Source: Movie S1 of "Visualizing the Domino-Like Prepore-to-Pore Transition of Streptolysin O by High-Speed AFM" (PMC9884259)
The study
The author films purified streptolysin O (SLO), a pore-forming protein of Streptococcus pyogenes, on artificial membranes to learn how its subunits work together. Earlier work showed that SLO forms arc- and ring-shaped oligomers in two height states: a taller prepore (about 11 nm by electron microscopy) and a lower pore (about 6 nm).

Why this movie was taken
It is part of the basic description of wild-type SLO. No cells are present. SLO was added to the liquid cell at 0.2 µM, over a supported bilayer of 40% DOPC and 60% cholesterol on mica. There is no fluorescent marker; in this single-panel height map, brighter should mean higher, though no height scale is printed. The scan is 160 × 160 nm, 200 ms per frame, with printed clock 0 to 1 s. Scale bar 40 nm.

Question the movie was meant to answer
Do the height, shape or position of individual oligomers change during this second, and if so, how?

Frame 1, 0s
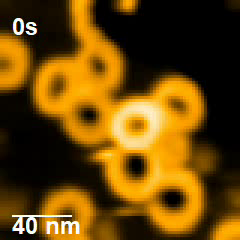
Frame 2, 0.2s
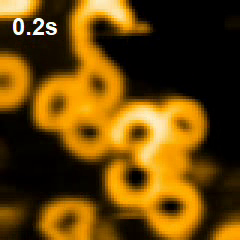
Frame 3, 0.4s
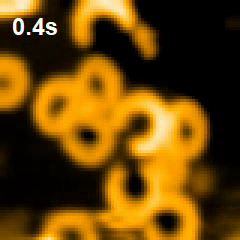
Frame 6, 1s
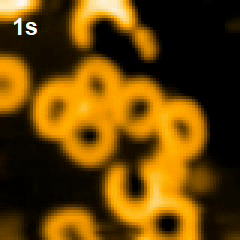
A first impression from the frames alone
The oligomer travels nearly one ring diameter while the rings beside it keep their arrangement. Seen: relative to the ring on its lower left, the central lumen moves about 25 nm toward the upper arc, including a large jump with the final loss of height. Known: prepores of a related toxin, suilysin, are mobile on membranes, whereas inserted pores are expected to be held more firmly. Inference: insertion may reposition the assembly, closure may shift its centre, or the low ring may be partly a different arc.

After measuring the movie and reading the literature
Toxin ring shifts sideways while inserting
In one filmed second, a single bacterial toxin ring shifted about 24 nm past its neighbours while it opened and sank into the membrane, and part of the ring that had already sunk still moved; what drove the motion is untested.

Limits first: this is one oligomer in one movie. No other movie shows comparable travel (0 of 5), and a test of whether motion follows insertion gave mixed results.

Streptolysin O rings stand tall before insertion and drop once they perforate the membrane. The question was whether the converting ring's wall travels, or only its hole.

In this movie the wall travels. Against the lower-left ring the lumen moves 24.8 nm; two other left rings give 25.6 and 24.1 nm. The field drifts about 13 nm unevenly, so frames were registered with a y-dependent shift. The upper wall then moves 25 nm, the lower wall 23 nm and the outer edge 24 nm. A fixed wall with a swinging end is excluded, though closure adds 2-3 nm to the last lumen step.

The edge moves by 8, 8, 1, 1 and 8.5 nm. The first step accompanies ring opening, when the paper still calls every subunit prepore; the second, lowering of one half; the third, lowering of the rest. The last carries a wall that was already low. So 'mobile prepore, fixed pore' is too simple for this ring. Nor do all neighbours keep still: the right one moves about 6 nm away and comes back 3 nm.

I tested the timing in six movies. The largest lumen step falls in the interval with the largest height drop in S2, S5 and S6, and the top two match in S5 and S7. Against this, rank correlations are weak in four of six movies, S4 disagrees, S2 has a 5.8 nm step with no drop, in S1 the largest lumen step meets only the third-largest drop, and unconverted tall rings move up to 4.5 nm (S4) and 5.3 nm (S7). Only S6 keeps its tall rings still. Rims outside S1 were not measured.

The default reading is a mobile, crowded ring that opens, slides into free space and inserts in stages. That insertion pushes it is inference. Motion lies along the slow-scan axis, so help from the tip is not excluded; nor, without labels, is a partial swap of arcs, which this paper shows can join or split within 0.3 s.

Fig. 2a displays the shift, but Figs. 1-3, 5, S1, S3 and S5 plot no displacement. The text already says prepores diffuse faster than pores. Suilysin prepores are known to be mobile, and perfringolysin O slows on insertion. What remains new is a well-measured single case, including the late shift of an already lowered wall.

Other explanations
1. Only the lumen appears to move because the ring opens and closes. For: the last lumen step exceeds the edge step by 2-3 nm. Against: walls and outer edge move. 5% as the full account of S1; quite possible for the 3-11 nm lumen steps in other movies, whose rims were not measured.

2. Scanner drift or scan distortion. For: uneven 13 nm field shift between frames 1 and 3; motion almost wholly along the vertical (slow-scan) axis. Against: rings at the same image height hold their places and the last step occurs with no field shift. 5%.

3. The tip pushes the ring. For: motion along one scan axis, soft crowded sample, streak beside the ring in frame 1. Against: rest in frames 3-5 under the same imaging; unconverted tall rings in S6 move at most 1.7 nm per interval. Untested as a helper; about 15%. Scan-angle or force changes would test it.

4. Identity swap or fusion with another arc. For: no label, 0.2-s sampling, the right ring also relaxes, the ring below is open, and the paper shows arcs binding, closing and splitting within 0.3 s. Against: continuous overlap through frames 3-5 and crest radius about 11.8 before and 13.3 nm after. 10%.

5. Plain prepore mobility, coincident with insertion. For: known mobility, S2 step without a drop, step 1 before most height loss. Against: rest in frames 3-5; last step carries an already low wall. About 55%; it is the default.

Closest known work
Nearest: PMC9884259 (source, opened): faster prepore diffusion, rings cut and opening outward, mobile pore-state arcs. Left as new: the measured 24 nm rim displacement of one ring, and the last shift of a wall already low.
PMC4381977 (suilysin AFM, opened in passages): prepores highly mobile and flexible; subunits slide apart on insertion, 8% diameter expansion. Differs: seconds to minutes per frame, no single ring followed through insertion.
PMC10086847 (perfringolysin O tracking, opened in passages): diffusion drops abruptly, attributed to insertion; merged complexes can diffuse on. Differs: fluorescence, no height.
PMC9418332 (perforin-2 HS-AFM, 200 ms, opened in passages): ring opening precedes propagating conversion; no displacement in the passages read.
PMC4841516 (listeriolysin O HS-AFM, opened in passages): inserted arcs propagate laterally at growing defects; no stepped ring translation in the passages read.

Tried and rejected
Lumen-only motion in S1: rejected by rim tracking. Uniform drift subtraction: inadequate for frames 1-2, replaced by y-dependent registration. 'Steps locked to insertion' as a general claim: not upheld by the timing test and narrowed. Automatic S5 tracking locked on a wrong minimum and was replaced by seeded tracking; one S5 reference (A) and frames 13-14 dropped (mis-tracking, streak). S2 references disagree by up to 4.5 nm net; its frame 4 lumen is unreliable because the ring is open. S6 frame 6 and S7 frame 7 (changed display) dropped. Palette is not a calibrated height, and the annulus brightness follows the lumen, so drop sizes are rough. Missing tests that cannot be run here: subunit labels, many transitions, changed scan angle or force.

